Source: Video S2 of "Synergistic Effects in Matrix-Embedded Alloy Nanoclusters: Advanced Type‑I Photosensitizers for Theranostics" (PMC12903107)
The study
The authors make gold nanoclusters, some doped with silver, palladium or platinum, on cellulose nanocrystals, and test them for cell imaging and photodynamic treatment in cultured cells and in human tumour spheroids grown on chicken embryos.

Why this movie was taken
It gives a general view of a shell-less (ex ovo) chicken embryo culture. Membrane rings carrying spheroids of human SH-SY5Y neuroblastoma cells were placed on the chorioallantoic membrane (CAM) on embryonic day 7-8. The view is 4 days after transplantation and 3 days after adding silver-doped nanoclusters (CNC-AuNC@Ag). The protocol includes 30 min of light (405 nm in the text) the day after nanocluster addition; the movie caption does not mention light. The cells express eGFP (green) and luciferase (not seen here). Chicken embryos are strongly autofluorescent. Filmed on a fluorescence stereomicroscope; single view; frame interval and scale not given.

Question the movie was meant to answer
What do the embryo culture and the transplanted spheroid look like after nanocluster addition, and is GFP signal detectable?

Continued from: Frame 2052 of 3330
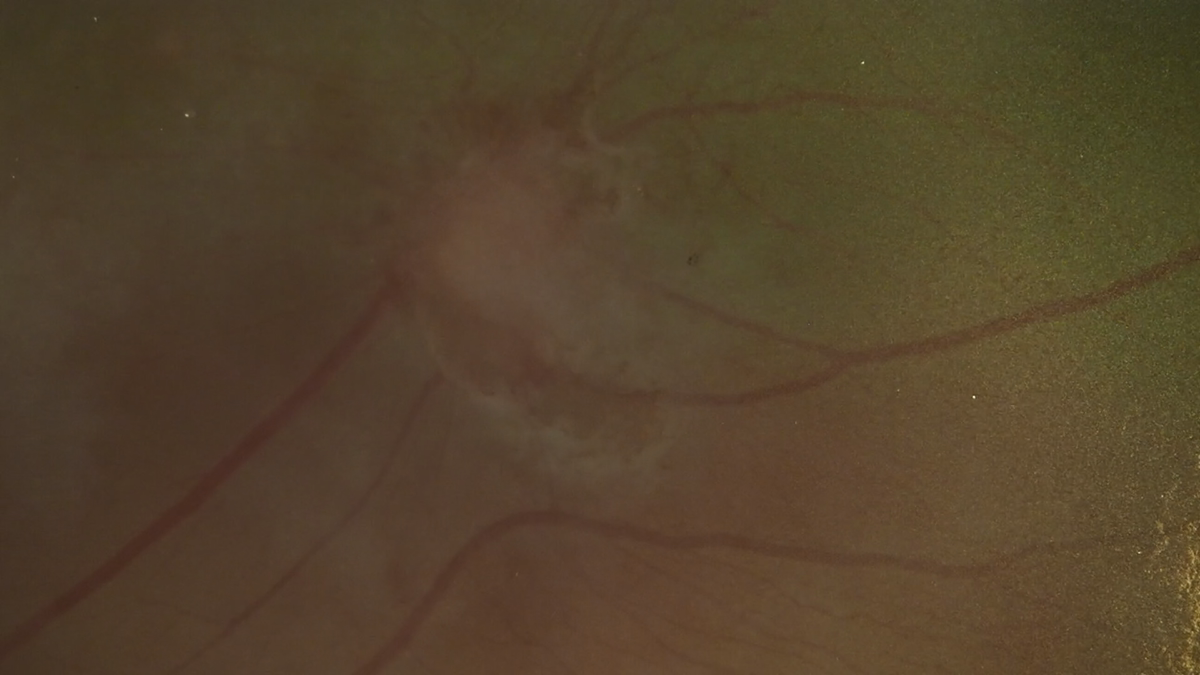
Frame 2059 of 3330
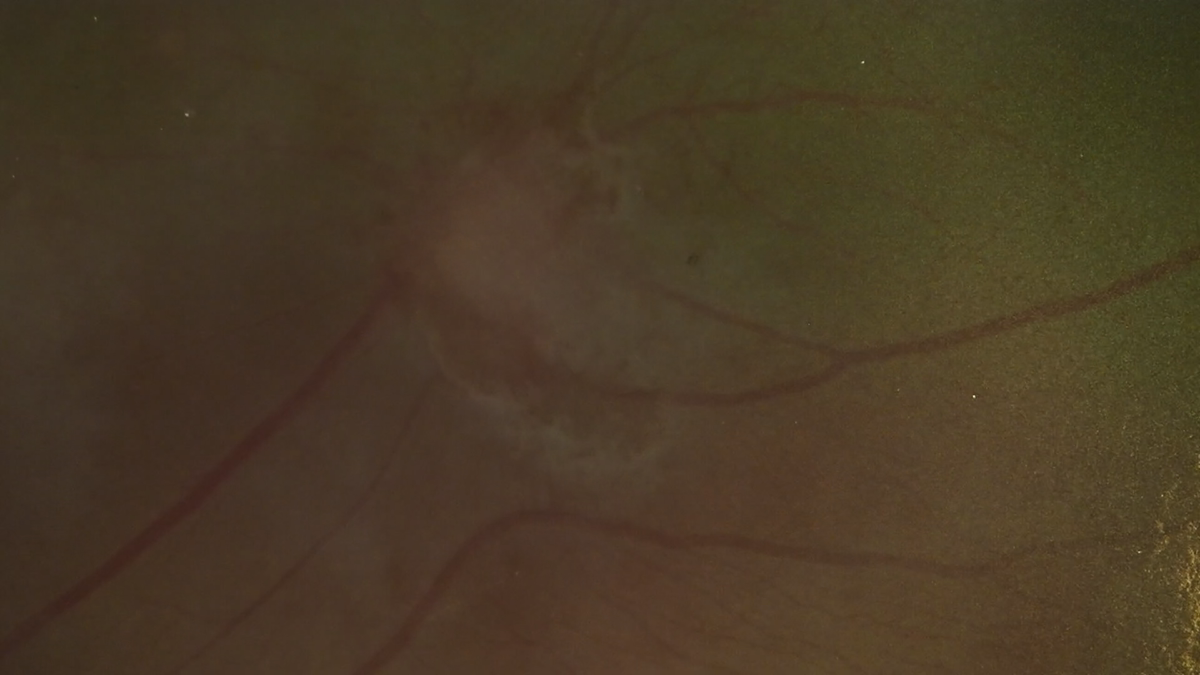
The graft and its host vessels show no physiological change over these few frames. The light falls a little further on tissue and background alike, while the vessel fork beside the pale mass and the thick trunk on its opposite side keep their positions and widths.

With brightness raised, the fine CAM branches that had seemed to fade are still there. They radiate from the graft's upper margin and leave the vessel passing below it. This supports the earlier view that they only lost contrast, and argues against constriction or emptying of the small-vessel bed. Haemoglobin in these vessels still absorbs the remaining white light, so they contain blood, but whether it is moving cannot be told.

The reddish upper zone has not visibly spread, and the ragged whitish rim is unchanged. The probable spheroid gives no glow distinct from its surroundings, so its eGFP, and any effect of nanoclusters on its cells, remain untested here.

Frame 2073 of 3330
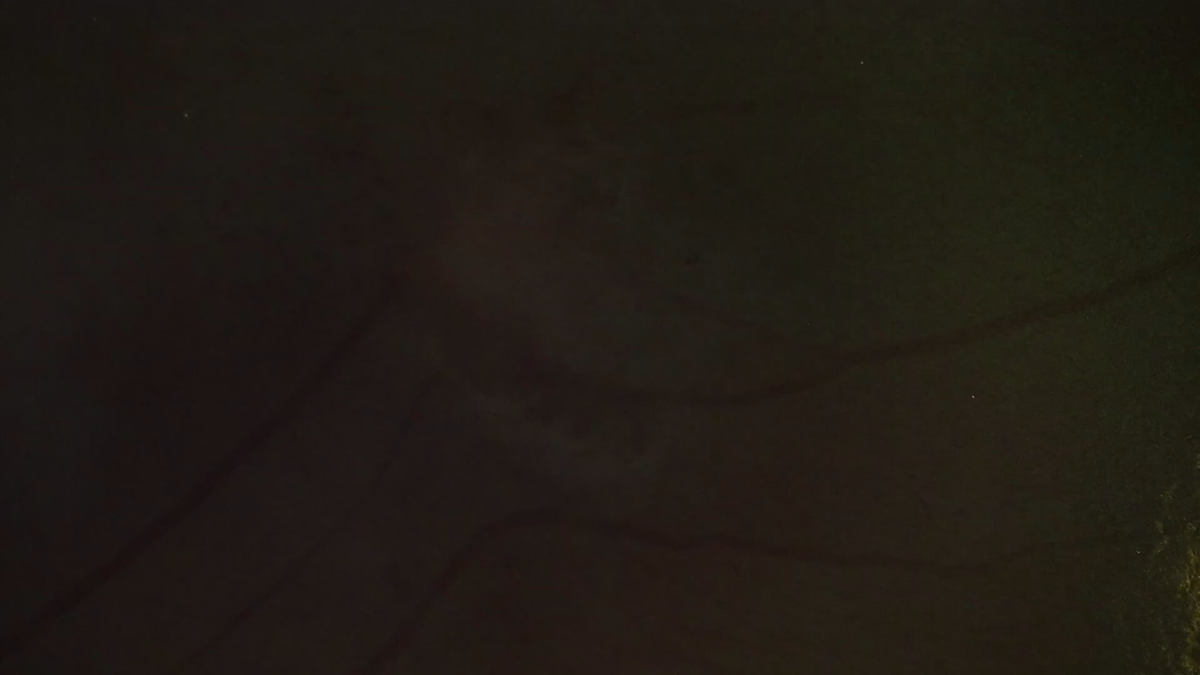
The graft and its host vessels show no physiological change as the white light falls almost to darkness. The forked vessel beside the pale mass, the thick trunk opposite and the vessel bowing below keep their paths and widths, so the CAM is not visibly contracting or shifting. The finest twigs sink into noise, but with brightening the main thin branch above the graft can still be followed, about as dark against its surroundings as before. The small-vessel bed is therefore losing contrast in a noisy picture and not emptying.

The near-darkness begins to be informative about eGFP. The probable spheroid fades along with the CAM and keeps a pinkish, scattered-light look, with no glow of its own emerging. Either excitation is not yet on or its emission is too weak to see here, so tumour-cell loss cannot be inferred. The greenish tint lies over host tissue away from the graft and dims with everything else, which fits leftover illumination rather than eGFP.

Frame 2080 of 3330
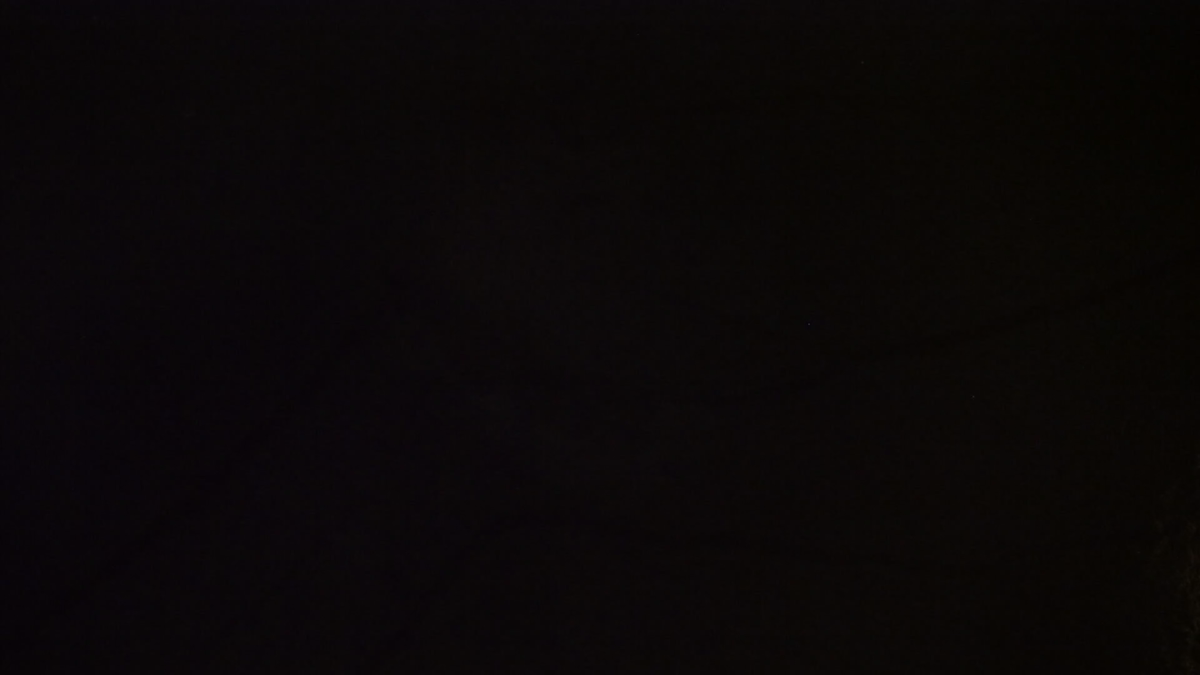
The graft and its host vessels show no physiological change. Most of the remaining light disappears within a few frames, continuing the fade already under way. It falls over graft and host alike, far too fast and evenly for blood loss or dying tissue, so the white light is still being turned down or off.

The forked vessel, the opposite trunk and the bowing vessel remain as dark lines on unchanged paths. Haemoglobin absorbs whatever faint light is left, so these vessels still hold blood, though flow remains unresolved.

The probable spheroid and its ragged rim are still slightly paler than the CAM. Both were already paler under white light, and surface glare persists too, so leftover scattered light explains this better than eGFP, although weak autofluorescence could add to it. The uneven tint crosses graft and host alike and is mostly noise at this signal level. I called the near-darkness informative about eGFP; without confirmed excitation, it says little about tumour-cell survival.

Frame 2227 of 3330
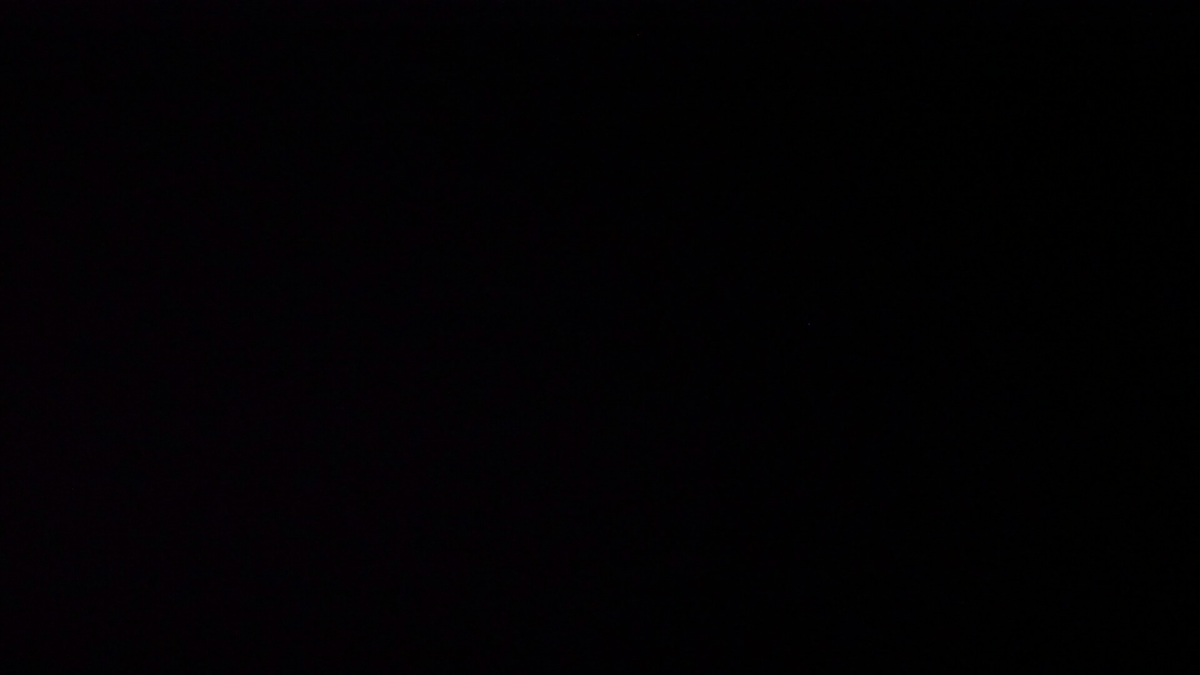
The graft and its host circulation can no longer be followed. By early in this interval the last light is gone, and neither the pale mass nor any CAM vessel can be made out even with strong brightening. The loss is as complete for host tissue as for graft, so it reflects the illumination and says nothing about blood flow or cell death.

The darkness does offer one useful control. Chicken embryo tissue and yolk are strongly autofluorescent, so effective blue excitation with an open emission path should make the host glow broadly, probably with vessels as dark lines where haemoglobin absorbs. No such tissue-shaped signal appears, so excitation is probably off or blocked, or exposure is too low. The missing eGFP therefore cannot be read as loss of neuroblastoma cells.

The faint haze on one side ignores the graft and vessel outlines and only flickers, which fits camera background. The graft's earlier paleness vanished with the light, supporting scattered light rather than lasting luminescence.

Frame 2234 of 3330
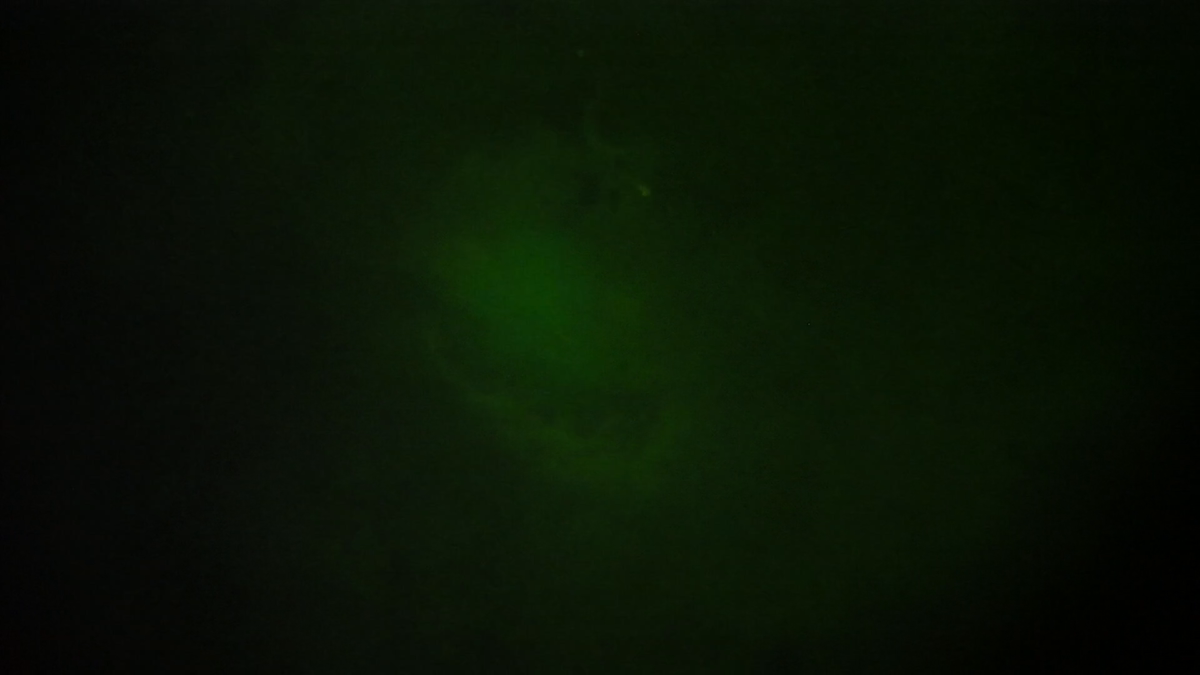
The neuroblastoma graft probably still contains cells holding eGFP: a diffuse glow now fills part of the pale mass, stronger than the surrounding CAM. It appears from darkness within a few frames, far too fast for new protein synthesis, so the excitation has been switched on. This supports the earlier view that the dark interval was no evidence of tumour-cell loss.

The glow is strongest toward one side of the mass, while the ragged lower rim is weaker and differs in hue, suggesting autofluorescence from dead cells, fibrin or thickened CAM more than eGFP. The small bright speck near the upper margin may be debris or nanocluster residue.

The uneven signal could mean that eGFP-bearing cells are concentrated there, or that depth, blood absorption and blur hide others. In the nanocluster-free Video S1, the clearest graft glows as a rounder, more even disc, but that is one embryo with other settings. Without a matched graft or a pre-treatment view, the signal measures neither killing nor survival. Faint dark patches near the upper margin may be blood-filled tissue absorbing light, but most vessels are not resolved.

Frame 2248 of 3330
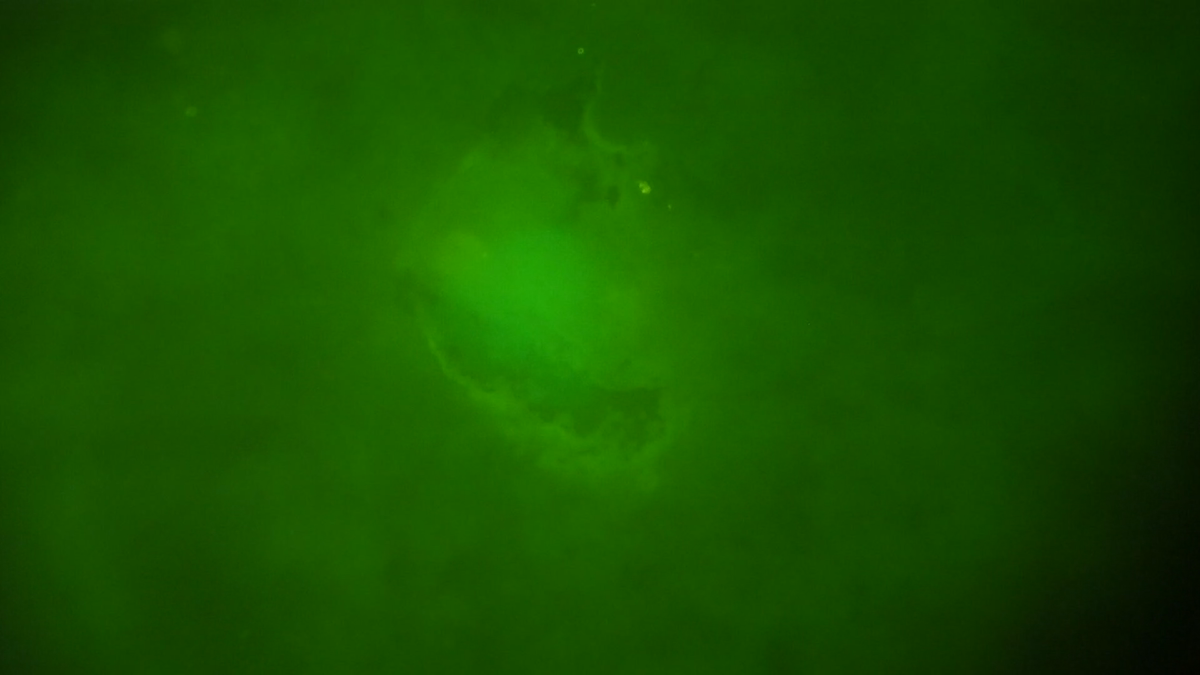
The neuroblastoma graft now shows a more convincing eGFP signal, because its core stays brighter than the host even as the CAM and yolk light up around it. The core's hue also differs from the yellower host glow and ragged rim, which fits eGFP over autofluorescence, though it is not proof. Host and graft brighten together about fourfold over some twelve frames and then level off, so excitation or camera exposure is settling; neither gene expression nor cell loss would act so broadly and fast.

A scalloped dark gap now separates the glowing mass from the lower rim. Its inner part is dimmer but keeps the core's hue, so thinner or deeper eGFP-bearing tissue, or light scattered from the core, may lie there; a fold, fluid or some blood could account for the darker outer part. Treatment-related cell loss cannot be inferred. The dark patches by the upper margin persist and may be the blood-rich zone.

I expected vessels as dark lines, and in the nanocluster-free Video S1 a broad trunk does show that way, but the thinner trunks here are not clear. Out-of-focus autofluorescence from yolk, fluid or membrane probably veils them, so this does not indicate lost perfusion.

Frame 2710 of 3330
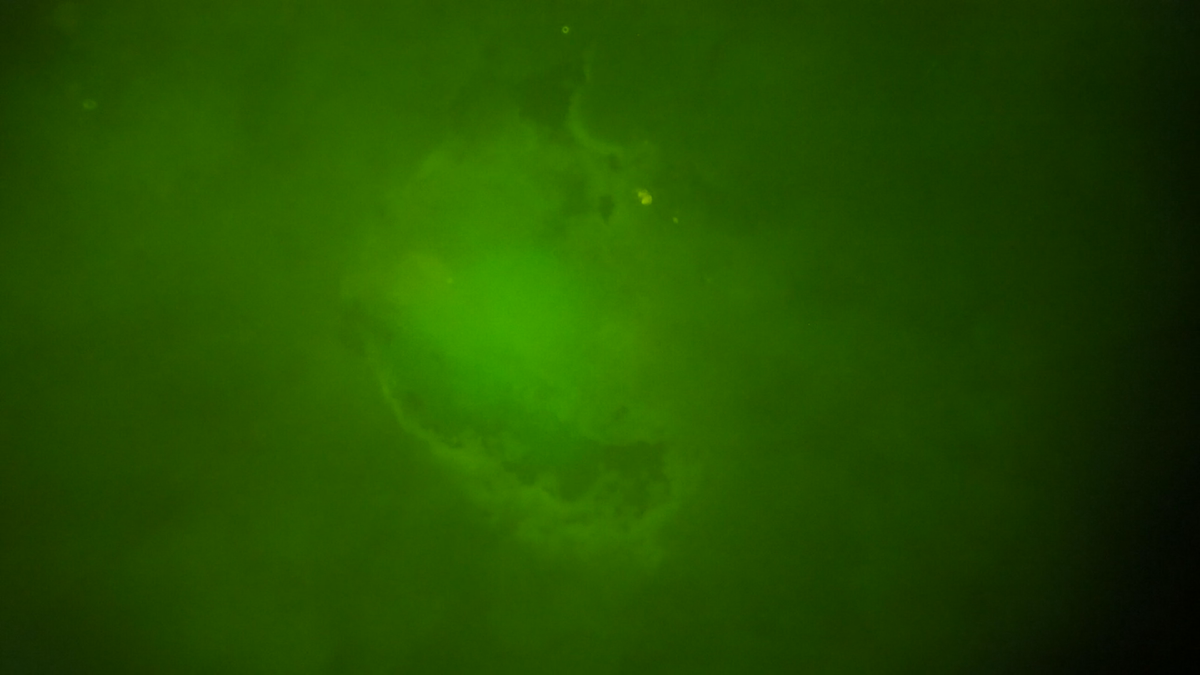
The neuroblastoma graft keeps its glowing core, with no clear physiological change. Core, rim and host landmarks spread apart by the same proportion, roughly a fifth both along and across the site, so this is zoom and not tumour growth. The scalloped dark gap enlarges only in step, which argues against the mass actively shrinking from its rim during this interval.

Graft and host both shift toward yellow early on, probably through camera colour adjustment, so absolute hue is a poor guide to eGFP. The core still stays less yellow than its surroundings and about 1.7 times as bright as the host from start to finish, so there is no selective fading, which continues to favour eGFP. The untreated graft in Video S1 differs from its host in hue in the same direction. The core's soft boundary probably reflects light scattering from cells deeper in the tissue, so the glow cannot outline the living tumour.

A rounder, yellower patch beside the core is now easier to distinguish, and it coincides with the palest tissue seen under white light. Dense, strongly scattering tissue with little eGFP would look this way: dead tumour, matrix or thickened CAM, with nanocluster residue also possible. Without spectral separation or a matched control, it does not show photodynamic killing.

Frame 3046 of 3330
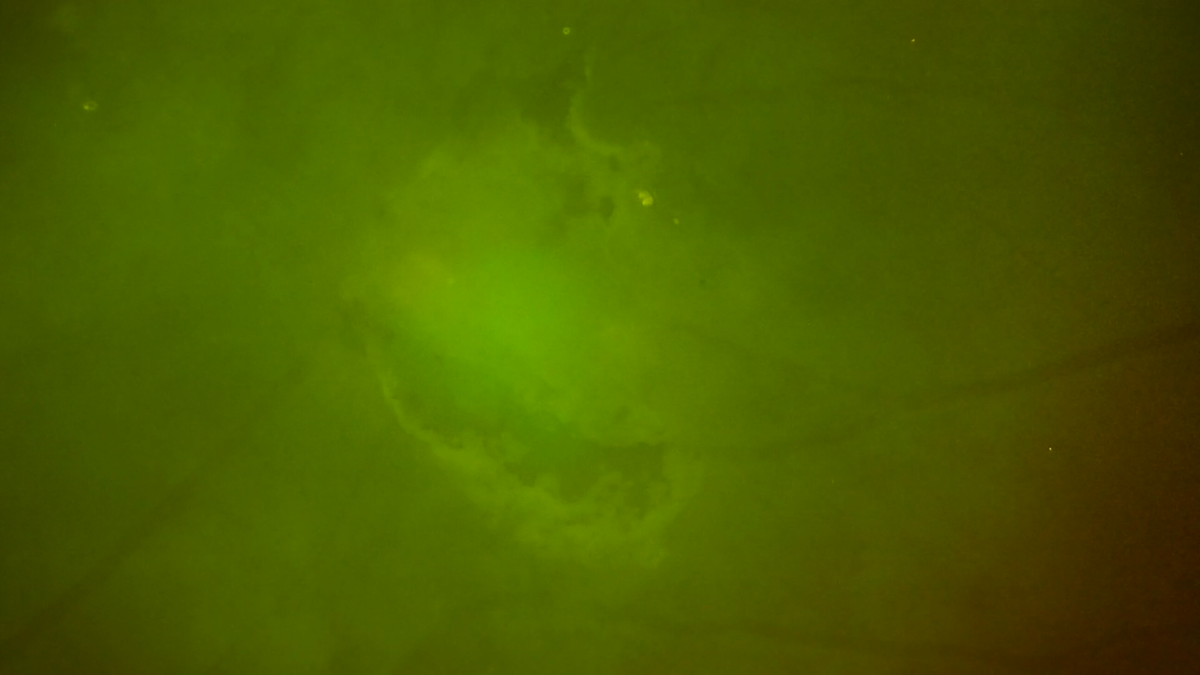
The host vessels around the graft still hold blood, and there is no clear physiological change. Graft and CAM look steady for most of the interval, then late on the trunk opposite the forked vessel and vessels on the other side and below reappear as dark lines. The whole field turns yellower and redder at the same time, even at the dim edge where fluorescence was weakest. Most likely some white light has been added back, letting haemoglobin absorption show again; this is not refilling. Gold nanoclusters can emit red light, but a graft-specific red signal would not spread this way.

The glowing core can now be placed against the vessels. The returning trunk runs toward the mass and fades near one end of the dark gap, so blood may contribute to that gap, though a fold or fluid remains possible.

Before the light changed, the core showed no obvious selective fading, so retained eGFP remains the best reading. Its lower contrast now comes from the added background and is not evidence of tumour-cell loss.

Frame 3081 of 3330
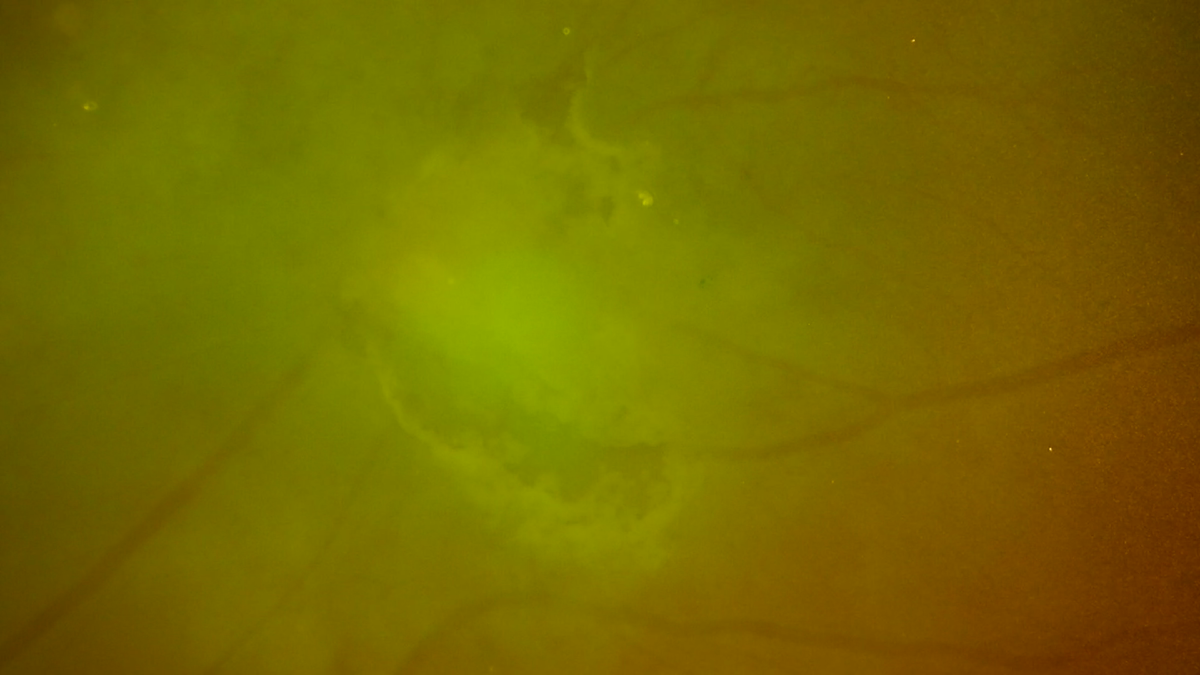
The host vessels still surround the graft as a blood-filled network, and neither shows a clear physiological change. The larger trunks sharpen first, then thinner branches, all on fixed paths as the whole field steadily brightens and reddens. This strengthens the reading that white light is being added and haemoglobin is absorbing it; new growth or refilling would not follow the lighting so closely.

The vessels can now be mapped against the glow. The forked vessel sends one branch toward the core and the other into one end of the dark gap, while the opposite trunk approaches the other end. I probably gave too little weight to the forked vessel's contribution: blood may explain part of the gap, though its scalloped middle could still be a fold or fluid. Another vessel reaches the upper margin, but entry into the tumour is unproven.

The core remains the most eGFP-like area, in the same place. Its falling contrast comes from added background, not evident tumour-cell loss.

